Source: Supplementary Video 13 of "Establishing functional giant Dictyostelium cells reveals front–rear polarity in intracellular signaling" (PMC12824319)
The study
The authors enlarge cells of the social amoeba Dictyostelium discoideum by partly blocking cytokinesis, with the myosin II inhibitor blebbistatin plus shaking culture. This gives multinucleated giant cells mixed with smaller ones. They use these to image signalling inside single cells, which is hard to resolve at normal size. Starved Dictyostelium cells signal to one another with cAMP.

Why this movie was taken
To film calcium and the actin cytoskeleton together in the same giant cell. Wild-type AX2 cells co-express the calcium sensor GCaMP6s (green, brighter when cytosolic calcium rises) and the F-actin probe Lifeact14-mScarletI (red). They were grown 6 days in shaking culture with 10 µM blebbistatin, then starved in buffer without the drug. Spinning-disk confocal, 40× objective. Three panels of the same field: left GCaMP6s, middle Lifeact, right merge. One frame every 5 s, 0 to 175 s (printed clock). The scale bar is probably 20 µm, as in the matching figure; the movie's own legend was not available.

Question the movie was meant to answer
How do calcium and F-actin each change over time and space within a giant cell, and is there any relationship between them?

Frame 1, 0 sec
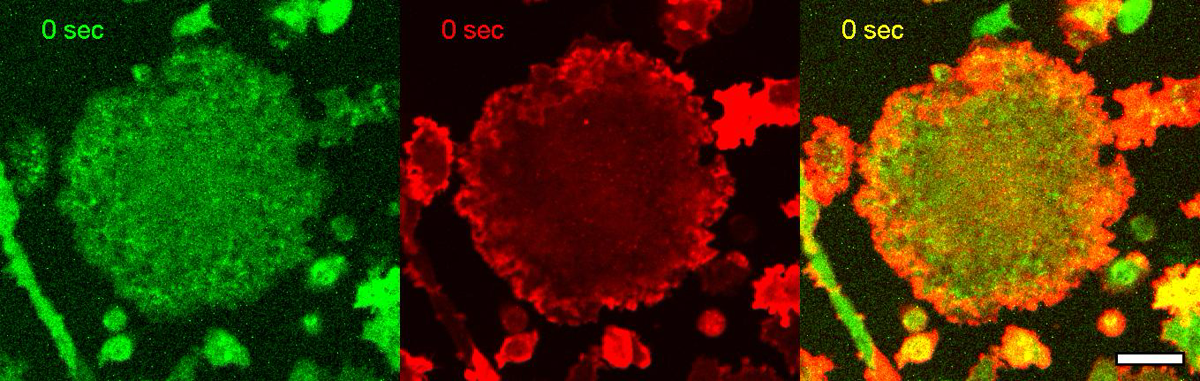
The giant cell is a single cytoplasm about 80 µm across (if the bar is 20 µm) that probably holds many nuclei, because blebbistatin blocked myosin II in the cleavage furrow while nuclei kept dividing. In starved Dictyostelium, extracellular cAMP binds cAR1 receptors, and work in normal-sized cells shows that this triggers both a brief cytosolic calcium rise, largely dependent on the IplA channel, and Arp2/3-driven actin assembly, after which pumps clear the calcium. In a cell about 10 µm wide these responses seem nearly simultaneous everywhere; here there is room to see whether calcium starts locally and spreads, and whether F-actin follows, leads or ignores it.

At 0 s the giant cell appears to be at resting calcium: GCaMP6s is dim and fairly even, mottled by small dark gaps that are probably vacuoles or other organelles excluding the sensor, with no front or hot spot. Its actin is already active, or at least polarised outward: Lifeact concentrates in a scalloped rim of ruffles and small protrusions around nearly the whole edge, with a dim interior, so the cell has no single leading edge. Some small neighbours have much brighter GCaMP6s, but one frame cannot separate higher calcium from higher expression or greater thickness.

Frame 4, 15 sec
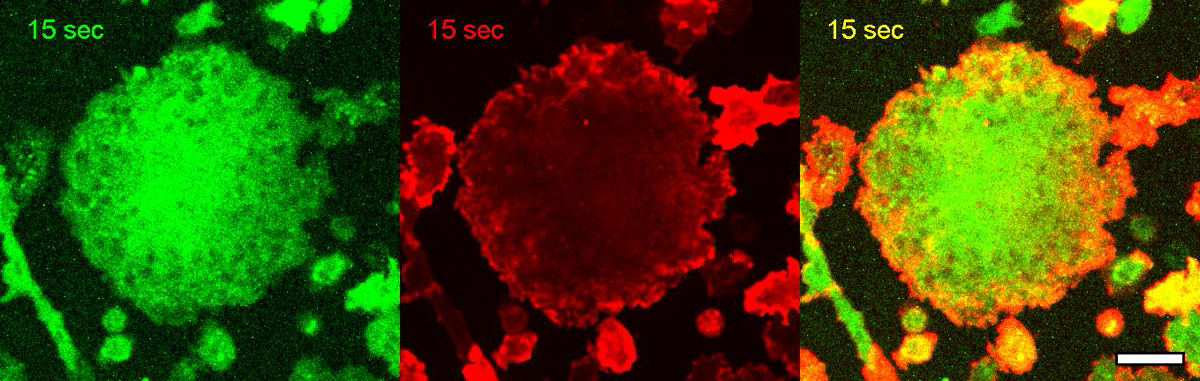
The giant cell has begun a calcium transient that starts locally and spreads. GCaMP6s is slightly raised left of the centre at 5 s, is up roughly 40% there by 10 s while the margins are still near rest, and approaches saturation across a broad central zone by 15 s, with the far margin lagging. Resting signal was fairly even, so this gradient probably reflects calcium, although greater thickness at the centre could exaggerate it. The front moves toward the far side at about 5 µm/s, too fast for passive diffusion over tens of micrometres, so either release is self-amplifying or a passing external signal opens channels in turn. The dark organelle gaps now stand out against the brighter cytosol.

F-actin does not rise with it. The Lifeact rim weakens by some 15% along the left and upper-left margin by 15 s, as calcium first climbs nearby, so neither clearly comes first. An elongated neighbour beside the left margin also shows a calcium rise, already present in its upper part at 0–5 s and strongest further down by 10 s. A shared trigger such as relayed cAMP is therefore plausible, though most other neighbours show no clear surge.

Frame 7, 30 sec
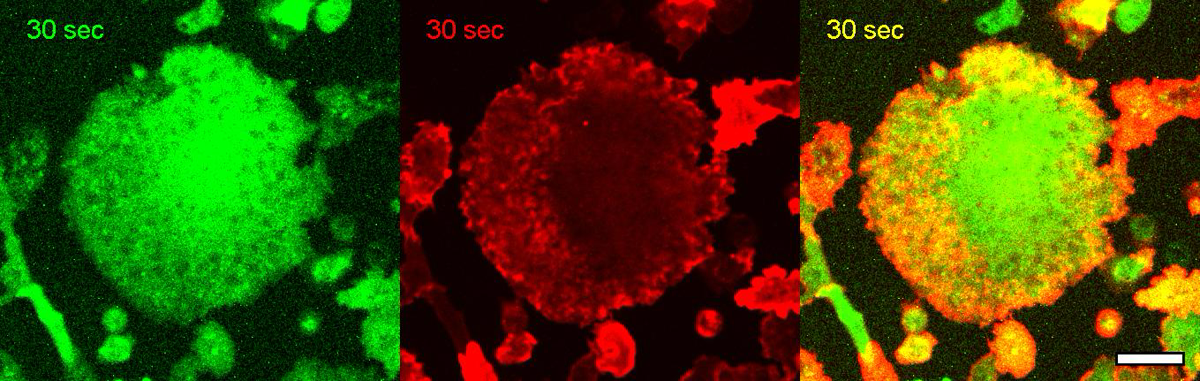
The giant cell's calcium transient peaks and clears unevenly, and F-actin assembles behind the clearing side. GCaMP6s saturates the centre by 20 s; the high zone then shifts toward the upper right, and by 30 s the left and lower cytoplasm has dimmed while the upper-right half stays high. The left margin rose later than the centre yet recovered first, so its transient was short; saturation hides the central peak.

Lifeact patches appear inside the lower-left margin at about 20 s, while calcium there is still falling, and fill roughly the left third by 30 s, ending sharply against the calcium-rich, actin-poor interior. The front advances at roughly 2 µm/s, well over ten times faster than self-organised Dictyostelium actin waves at about 6.5 µm/min [PMC3199247], so a spreading signal probably triggers local, perhaps Arp2/3-driven, assembly. It is also slower than the calcium front. Calcium may restrain actin until it falls, or a passing cAMP stimulus may drive both with different delays. The upper lobe, high in both signals, argues against strict exclusion, unless it is thicker.

The lower segment of the elongated neighbour brightens sharply from 20–25 s, after its upper part has dimmed, so a signal is probably also passing between cells.

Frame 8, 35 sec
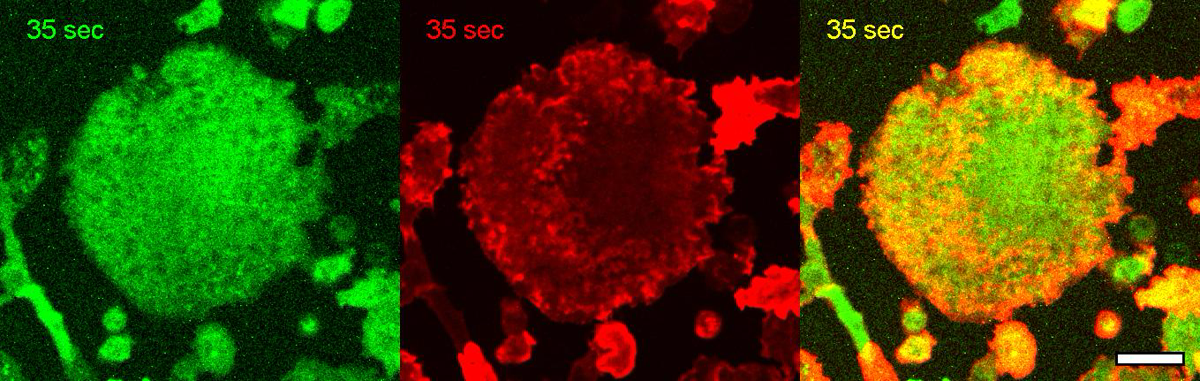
The giant cell now clears calcium from the region that had stayed high, while its left margin starts to rise again. GCaMP6s drops out of saturation across the upper-right half within 5 s, leaving a residual high right of centre, so calcium entry or release has largely shut off there and pumps probably dominate. Along the outermost several micrometres of the left margin, which had recovered, the signal is already about 15% higher than at 30 s. A second event is therefore beginning before the first has fully ended.

Lifeact patches advance several micrometres from the left and also inward from below, so the actin-poor area shrinks to the cell's upper-right centre, matching the last calcium-rich zone. Actin has not yet filled that zone although its calcium has mostly fallen, so falling calcium does not trigger assembly instantly; a lag or a separate, slower signal fits better. Lifeact also weakens just behind the left front, making it more band-like, probably as the first filaments disassemble. The left front moves at about 1.5 µm/s here, slightly slower than before.

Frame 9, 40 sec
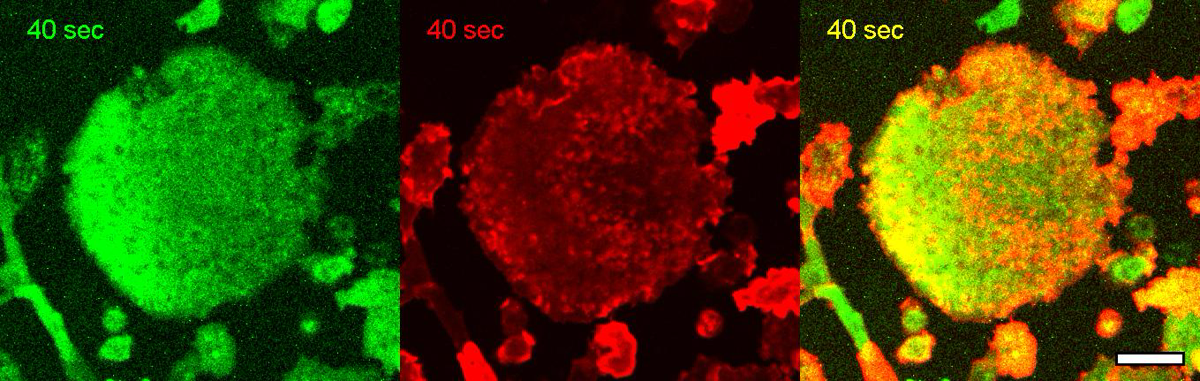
The giant cell fires a second calcium transient from its left margin, about 25 s after the first reached it. GCaMP6s, only slightly raised along that edge at 35 s, now nears saturation in a crescent reaching roughly 20 µm inward and along the lower margin, grading off toward the centre, while the opposite side falls further. The side that cleared first is the first to fire again, which suggests an excitable calcium system recovering from a refractory period.

Lifeact patches largely vanish from the left third inside the rim and now populate the middle, upper and lower interior, closing on an actin-poor area right of centre. Actin thus probably assembles and disassembles as a travelling band, again entering cytoplasm where calcium has just fallen. Its weakening on the left and the new calcium rise both began by 35 s, so their order is unclear. Two separate cAMP pulses are unlikely to explain refiring so soon, since calcium oscillations in aggregating cells recur every few minutes [PMC9300675]. One passing pulse could still evoke a double response: in another GCaMP6s recording of this study, two giant cells also fire twice about 25 s apart within one round of firing.

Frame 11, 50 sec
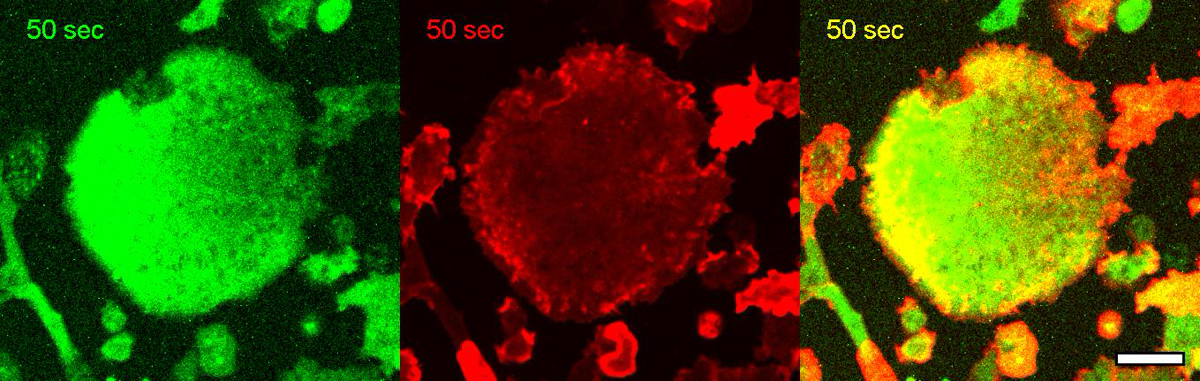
The giant cell's second calcium transient strengthens on the left and runs along the lower margin, while weakening as it moves inward. GCaMP6s saturates the left third by 45 s; the zone then widens by under 10 µm, and the signal falls off steadily toward the right interior, which rises only slightly and late. Along the lower margin the rise reaches the lower right by 50 s, where it is at least as strong as in the first transient. The upper lobe rises too. The interior that recovered last may still be partly refractory, although saturation can hide the wave's true shape.

The first actin wave is ending: Lifeact patches fill the right interior almost together at 45 s, so the last stretch was crossed faster than before, and by 50 s they persist only as a fading cluster there. They fade even where calcium has barely risen, so high local calcium is not needed for disassembly. Meanwhile, Lifeact builds modestly into a band inside the left and lower-left margin, within calcium-rich cytoplasm. That weakens my idea that calcium restrains actin until it falls. Renewed assembly about 10 s after calcium rose there suggests linked rhythms with a delay, but not that calcium drives actin.

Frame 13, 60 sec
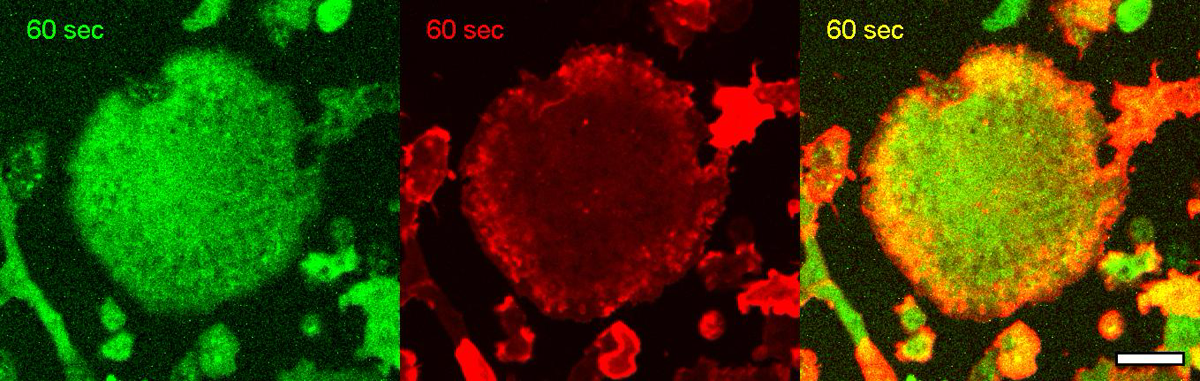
The giant cell ends its second calcium transient as a wave that faded on its way across. GCaMP6s falls out of saturation over most of the left third by 55 s, earliest in the lower left, and by 60 s is only moderately bright, with an excess left of centre. The right interior and upper right rise by no more than about 25%, peaking near 55 s, so the transient reached them late and weak, probably because that cytoplasm was still partly refractory or because the signal only leaked in. The lower right, which had risen strongly, has nearly recovered.

The last interior Lifeact patches on the right are gone by 55 s. F-actin then persists as a band in the outer 10 µm of the left and lower-left margin, and by 60 s an incomplete ring also covers the upper lobe, upper right and lower right around an actin-poor centre. It does not advance inward. The upper-right edge strengthens where calcium rose little, while the lower right gains little after a large rise, so the size of the local calcium rise does not predict assembly. Calcium and actin may share an upstream rhythm, although a weak calcium signal could still contribute.

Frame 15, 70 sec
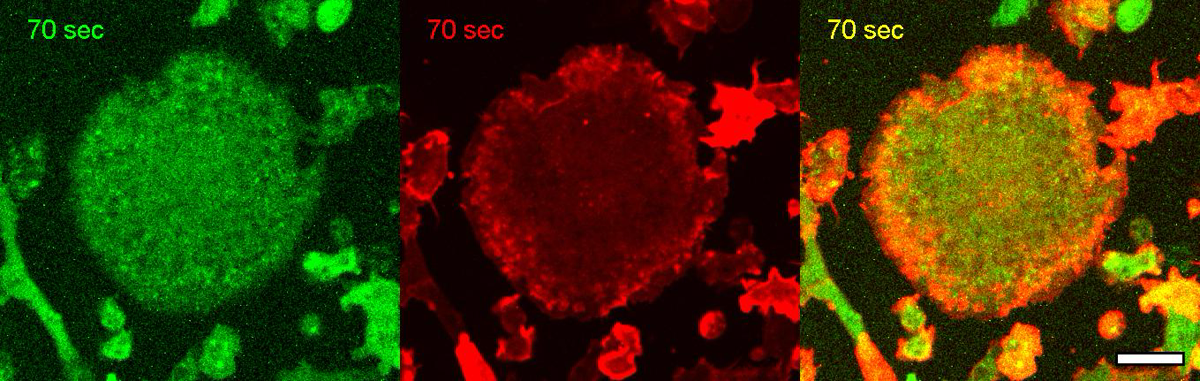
The giant cell returns to low calcium nearly everywhere, and no third transient starts. The remaining GCaMP6s excess left of centre fades mostly by 65 s, leaving an almost even, mottled signal by 70 s. Several bright neighbours hold steady meanwhile, so pumps removing calcium explain this better than bleaching. Thirty seconds have passed since the left margin fired, longer than the 25 s gap between the first two transients, so a regular internal rhythm has little support. The second event may instead have been a single re-excitation or the second phase of one response, although a slower rhythm remains possible.

F-actin outlasts the calcium rise. Lifeact patches persist as a broad peripheral ring, somewhat softer on the left, with little further advance into the actin-poor centre. Assembly is therefore probably being renewed at the edge without elevated bulk calcium, though persistent filaments could look similar. Low calcium alone evidently does not let actin invade the centre: the first round's spreading wave needed something more.

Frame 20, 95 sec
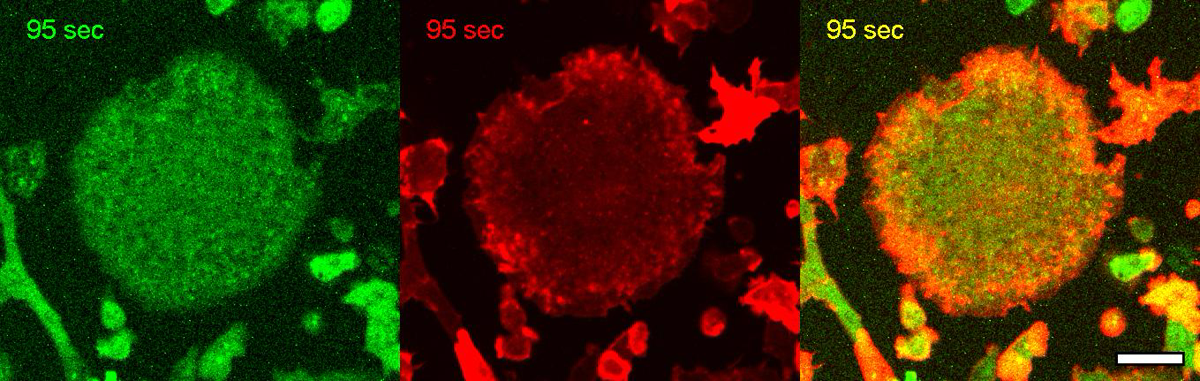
The giant cell stays at low calcium for this whole interval, while its peripheral actin remains active. GCaMP6s is even and mottled, perhaps slightly dimmer than at 70 s, with no local rise. The left margin has now gone 55 s without refiring, more than twice the first interval, so a regular 25 s rhythm looks unlikely. The calcium system has probably had time to recover and is simply not being triggered, although reduced excitability would look the same.

F-actin is not just decaying after the second transient. Lifeact patches brighten along the lower-left margin from about 80 s, forming a denser cluster by 85–95 s, and small protrusions come and go along the edge. This supports renewed local assembly over leftover filaments, and shows it needs no detectable bulk calcium rise. The cluster barely spreads inward, so the cell sustains two kinds of actin activity: calcium-independent edge turnover, and the fast inward wave seen only after the first large transient.

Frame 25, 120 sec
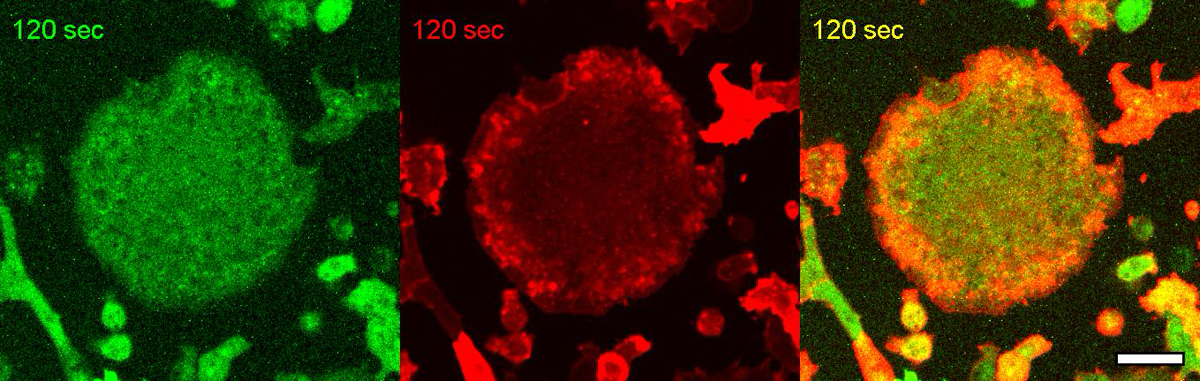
The giant cell keeps calcium low and even, while actin assembly continues around its periphery and shifts in strength. GCaMP6s shows no rise above frame-to-frame flicker, so the left margin has now gone 80 s without refiring. Slow recovery alone is becoming a less likely explanation than the absence of a trigger, or lower excitability.

F-actin is redistributing within the ring. From about 105 s, Lifeact patches become denser along the lower-right margin and extend several micrometres inward, are still prominent at 115 s, then thin on their inner side by 120 s. The centre stays actin-poor. This local rise and partial retreat suggests assembly that starts but cannot sustain itself inward, perhaps because an activator such as Ras or PI3K signalling stays confined near the edge; neither is imaged here. Many patches now sit just inside a dimmer, smoother margin, so strong assembly does not necessarily push the membrane outward.

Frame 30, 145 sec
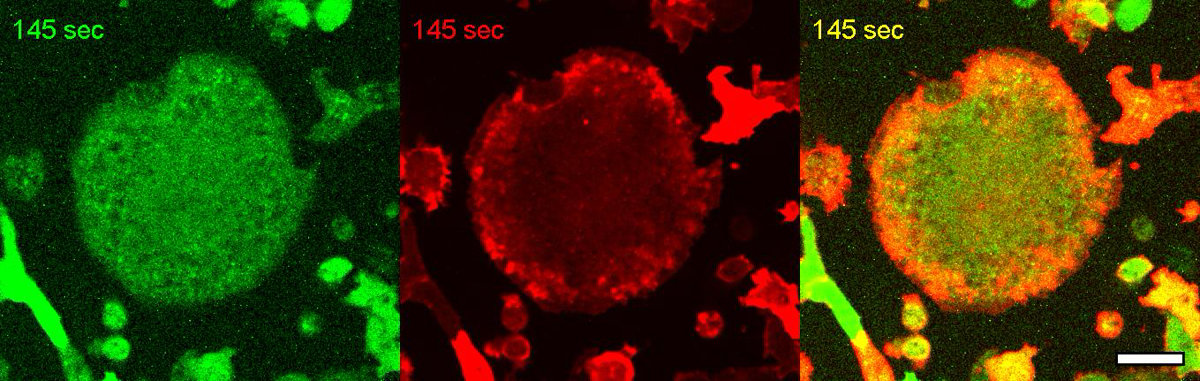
The elongated neighbour beside the giant cell's lower-left margin fires calcium again, this time starting from its lower segment, while the giant cell does not fire. GCaMP6s first rises near that segment's lower end by 125 s and saturates its roughly 20 µm length by 130 s, a spread about as fast as in the giant cell. It stops sharply at a Lifeact-lined junction; the segment beyond brightens at 135 s and is near saturation by 145 s. In the first 30 s of the movie the order was the reverse, upper then lower. This is probably two cells touching end to end, firing 5–10 s apart through contact, a released signal or a shared stimulus, though a constriction within one cell could also delay the wave. The firing segments show no clear actin change yet. Another small cell just below the giant cell begins to brighten by 140–145 s.

The giant cell's left margin has now gone 105 s without refiring; its GCaMP6s has only crept up by several per cent since 120 s. Its peripheral Lifeact patches keep shifting modestly around an actin-poor centre. This round of firing therefore looks local to individual cells or contacting groups, unlike the earlier one, in which the giant cell and this neighbour fired within seconds of each other.

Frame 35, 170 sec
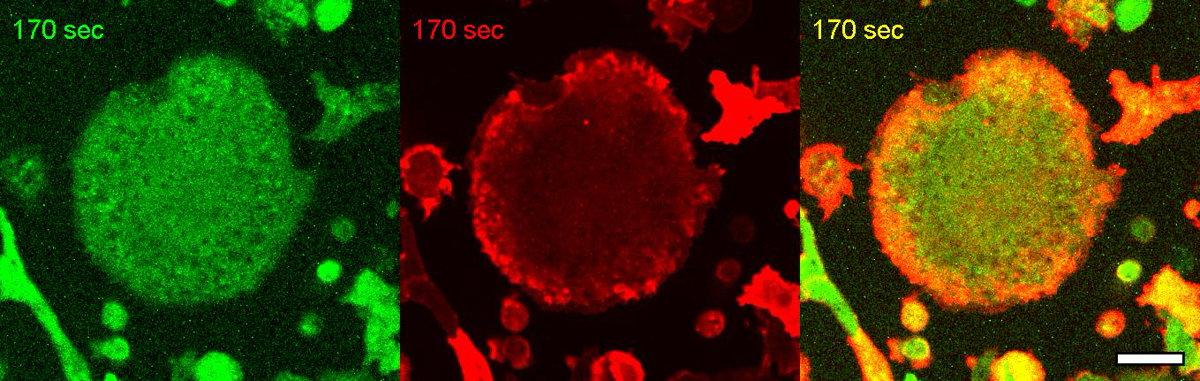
The elongated neighbours hold calcium high for much longer than the giant cell did, then begin to clear it, while another small cell just below the giant cell fires. GCaMP6s stays saturated in both elongated segments until about 160 s. By 165 s the lower segment, which fired first, starts to dim and its dark organelle gaps reappear; the upper one follows slightly by 170 s. Saturation hides the peak, but at least 30 s of high signal suggests slower pumping or prolonged entry, or simply more sensor. The small cell, already rising at 145 s, is saturated from 150 to 165 s and is only partly recovered at 170 s. Neither firing cell shows an obvious Lifeact surge, so a calcium rise does not reliably bring a visible actin wave.

The giant cell still does not fire, 130 s after its left margin last did, although its upper lobe has brightened slowly in GCaMP6s by about 10% without a matching Lifeact trend. Its actin patches strengthen along the left margin and thin inside the lower-right edge, again without a calcium transient. Several neighbours firing within 25 s leaves a weak shared stimulus possible, with the giant cell less responsive.

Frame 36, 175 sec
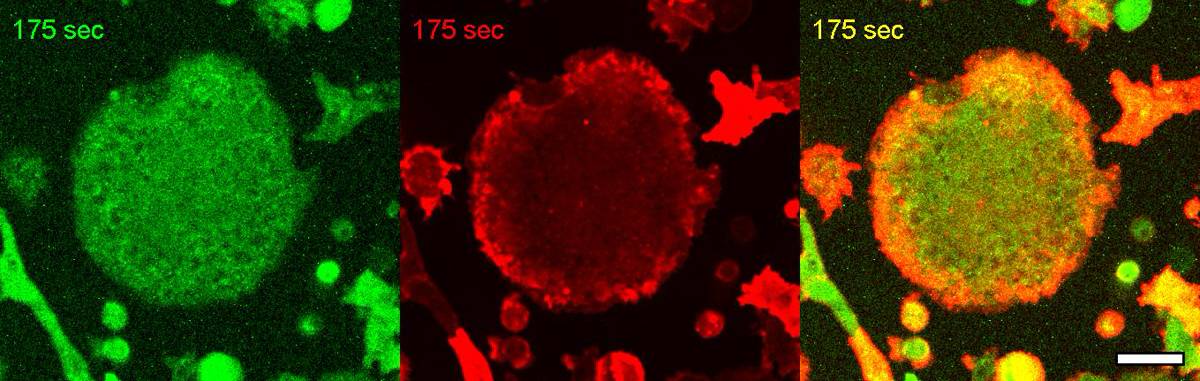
The giant cell ends the movie without a third transient and with its edge actin still active; little changes in these last 5 s. GCaMP6s is steady, though it sits about 10% higher than at 120 s, and more in the upper lobe; this slow creep could be a small calcium rise or a change in thickness. Lifeact patches persist in the peripheral ring around an actin-poor centre. The elongated neighbours continue to dim, so their calcium is still being cleared.

Over the whole movie, calcium and F-actin look coupled only conditionally. The first transient crossed the cell within about 10 s, and a slower actin band followed, trailing the calcium rise by about 10 s at the lower left but by about 30 s on the right, where it arrived soon after calcium fell. The second ran strongly through the left and along the lower margin but faded across the interior, and actin rebuilt mainly at the edge. Afterwards, actin turned over for over 100 s without a calcium transient. A shared upstream trigger with different delays probably fits best, but two transients in one cell cannot exclude calcium helping to start the large wave. Blocking calcium entry would test that.

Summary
The giant cell is one cytoplasm, probably multinucleate, in which calcium rises briefly and is then cleared, while actin assembles at the edge or in travelling bands. GCaMP6s began to rise left of centre at 5–10 s and saturated the centre by 20 s. The high-calcium zone shifted to the upper right and cleared by about 35 s. Lifeact patches appeared inside the lower-left margin at 20 s, filled the left third by 30 s and crossed the interior as a band, gone by 55 s. A second calcium transient began at the left margin at 35–40 s, ran along the lower margin to the lower right by 50 s, faded across the interior and cleared by 70 s, while actin rebuilt as a peripheral ring. From then to 175 s no transient occurred but edge actin kept shifting; the outline smoothed and slowly drew in by about 3 µm. An elongated neighbour fired around the time of the first transient. It and another small cell fired between 125 and 150 s without recruiting the giant cell. Known cAMP signalling can trigger both responses, but cAMP was not imaged here.

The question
The movie answers the first part clearly and the second partly. Calcium changes as brief transients, one spreading at about 5 µm/s across the cell (5–35 s) and one strong on the left and lower margin (35–65 s). F-actin changes as a slower band, about 2 µm/s at first (20–50 s), then as a lasting peripheral ring. The delay from calcium rise to actin grew from about 10 s at the lower left to about 30 s on the right, so it is not fixed; assembly matched the local fall in calcium more closely, from a few seconds before its half-recovery to several after. The link is conditional: actin built in calcium-rich cytoplasm at 50 s, a full-size rise at the lower right brought little actin, and edge actin turned over without transients (70–175 s). A shared trigger probably fits best; causation is unresolved with two transients, 5 s sampling and saturation.

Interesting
First, the left margin refired about 25 s after the first transient, but the wave faded across the interior that recovered last, which may still have been refractory. In another GCaMP6s recording of this study, two giant cells also fire twice about 25 s apart, in rounds roughly 8 min apart. The doublet may therefore be a two-phase response to one cAMP pulse. I am confident of the doublet, less of its cause. Single local cAMP pulses with non-saturated imaging would test it.

Second, the actin band ran more slowly than the calcium wave and entered each region about when calcium fell there. Falling calcium may permit assembly, or a slower signal such as Ras activation may carry the band. The timing is clear, the interpretation tentative, because later assembly occurred in high calcium. A Ras reporter, and iplA-null giant cells, would test it.

Third, two apparently touching neighbours fired one after the other twice, upper then lower in the first 30 s and lower then upper at 125–145 s, without an obvious actin surge the second time. Contact or a released signal may relay firing in either direction. I have moderate confidence in the order but low confidence in the mechanism, because they could be one constricted cell. A membrane marker and laser-triggered firing would test it.

